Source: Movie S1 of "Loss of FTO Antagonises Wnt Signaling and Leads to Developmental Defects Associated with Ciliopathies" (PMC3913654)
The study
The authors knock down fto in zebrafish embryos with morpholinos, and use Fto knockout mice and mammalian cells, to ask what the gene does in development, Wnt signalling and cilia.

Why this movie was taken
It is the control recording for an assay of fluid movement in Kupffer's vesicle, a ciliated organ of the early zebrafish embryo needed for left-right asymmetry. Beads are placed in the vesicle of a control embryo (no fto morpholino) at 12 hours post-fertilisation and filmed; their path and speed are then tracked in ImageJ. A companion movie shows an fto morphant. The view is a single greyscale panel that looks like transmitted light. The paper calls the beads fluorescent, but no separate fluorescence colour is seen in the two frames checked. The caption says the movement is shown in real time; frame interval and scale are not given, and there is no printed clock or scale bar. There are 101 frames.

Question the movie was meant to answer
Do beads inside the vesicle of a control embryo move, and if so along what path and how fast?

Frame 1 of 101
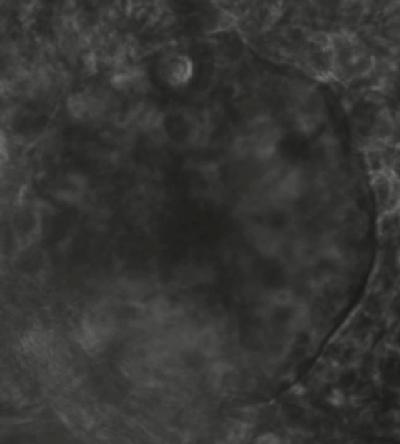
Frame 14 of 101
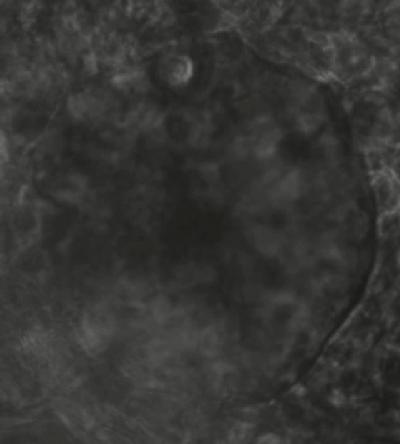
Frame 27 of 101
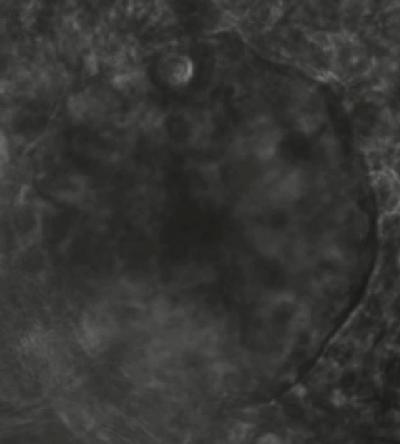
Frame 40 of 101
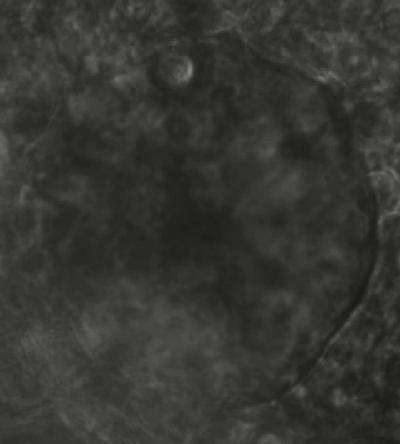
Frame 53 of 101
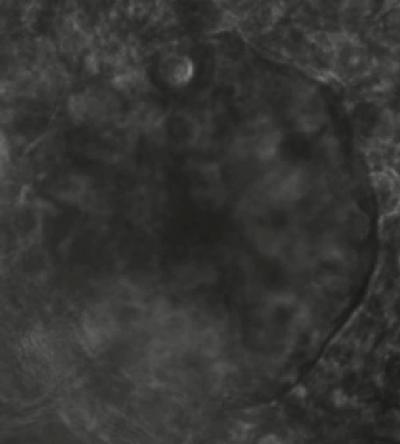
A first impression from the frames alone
A bead-sized body whirls in place for the whole recording while a free bead flows past it. Seen: the body jumps about 2 to 3% of a lumen diameter between most frames (measured in the notes), always returns to the same patch, and stays when the free bead passes around frames 43 to 51. Known: the lining carries rotating motile cilia, and beads can adhere to cilia or membrane. Inference: a bead or debris fragment is stuck to, or trapped around, one beating cilium, making it an accidental single-cilium reporter. A local eddy, or a cilium tip or apical protrusion seen directly, would look similar. It also bears on the assay, because held beads counted as tracers would distort path and speed measurements.

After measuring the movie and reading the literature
A bead-sized speck circling in place inside Kupffer's vesicle
In one film of one control zebrafish embryo, a bead-sized speck keeps jumping rapidly around a tiny fixed patch while a free bead streams past it, probably because a beating cilium holds or traps it, although no cilium can be seen.

What cannot be tested here comes first: no cilium is labelled, the filming is too slow to read the beat, and there is no motility mutant. The cause is therefore inferred, from 1 body in 1 of 1 control movie, with none in 1 of 1 morphant movie.

Kupffer's vesicle is lined by single motile cilia whose rotation drives the flow that sets left and right. The movie was meant to show beads riding that flow. One does, anticlockwise in the image, at about 4.7 px per frame. Near its route a second body of similar size never leaves.

That body is real. It is the strongest moving thing in the field, tracked in 89 of 101 frames, confined to a patch about 12 px wide, with a median step of 8.5 px, about 2.5% of the lumen. Its motion is bounded and tends to repeat after two frames in all three thirds of the film, which diffusion would not give. It spreads in two dimensions far beyond localisation error, and its contrast follows its position (r=0.85), as a tilted path through focus would. Flicker, interlacing and drift are excluded.

Several measurements go against the first wording. The nearest wall edge is about 18% of the lumen away, so the body is not just inside the wall. The positions cannot be told from a filled disc. Apparent direction changes sign between thirds, and coherence falls to 0.40 in the middle third. In frames 41-53, as the bead passes, the mean position sits lower in the image than in any other window: it stays, but may not be undisturbed. No stalk is seen.

The best reading is that one cilium on the roof or floor drives a bead or fragment, stuck to it or held in its eddy. Published beat rates of 34 to 42 Hz could alias to this rhythm. I give drive by one or a few cilia 0.8, but attachment only 0.45, because an artificial node shows trapped, loopy particles.

A synthetic body of bead-like contrast would have been found in the morphant movie, but one embryo each, at different magnification, says nothing about fto. The paper's text passages and Fig 5E do not mention a held bead; a compact control track there could not be matched to this movie, so bias in the published speeds is not shown. A bead reporting a cilium's beat is known in vitro. What is left is one unlabelled candidate in a living embryo.

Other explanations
1) Free particle trapped in the eddy of one cilium (0.3). For: loopy trapped particles in an artificial node (PMC13267319); possible shift as the free bead passes. Against: those show loop-averaged displacement, here only 1-2 px between 25-frame blocks; film short, not excluded. 2) Cilium tip or apical protrusion seen directly, no bead (0.12). For: no stalk needed. Against: round, bead-sized, strong contrast. 3) Motile contaminant on a local circuit (0.05): wandering rhythm fits, fixed centre does not. 4) Brownian tether (<0.03): lag-2 MSD far below lag-1 in 3 of 3 thirds. 5) Interlace, compression or drift artefact (<0.01): no global odd-even difference; only this patch shows it. Remainder: other or unknown drive.

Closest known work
Nearest: PMC13267319 (passages opened): loopy motion of a particle trapped in a cilium vortex, one loop per rotation, in an artificial node. Same: particle circling at one cilium in a left-right organizer geometry. Differs: engineered cilia, loop-averaged displacement, no embryo. PMC6197291 (opened): microbead on the tip of an isolated tracheal cilium as beat reporter; deliberate, in vitro. PMC5383854 (opened): KV beat 33.9 Hz, cites microbeads at 11.1 um/s and 42.1 Hz; no stuck particle in passages read. PMC4980428 (opened): KV flow model; loopy drift near cilia in mouse, chaotic layer near KV cilia. PMC5544429 (keywords only): none found. PMC7614964 (abstract only): force applied to a nodal cilium. Left as new: only one unlabelled candidate in a living Kupffer's vesicle.

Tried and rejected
Ring vs filled cloud: inconclusive; centre occupancy 5.6% vs 9.4% for a disc, about 5 vs 8 frames, not significant. Handedness: mixed, sign changes by third. Stalk by phase-binned averaging: none. Elongation along the tangent: R 0.37, no better than a fixed orientation (0.46), likely optical shear. Unaffected during the bead pass: not upheld, mean y outside the range of other windows. Other fast whirlers in the main movie: none; two slow spots at (255,117) and (136,128) not pursued. True frequency and micrometres: not recoverable, no frame interval or scale.

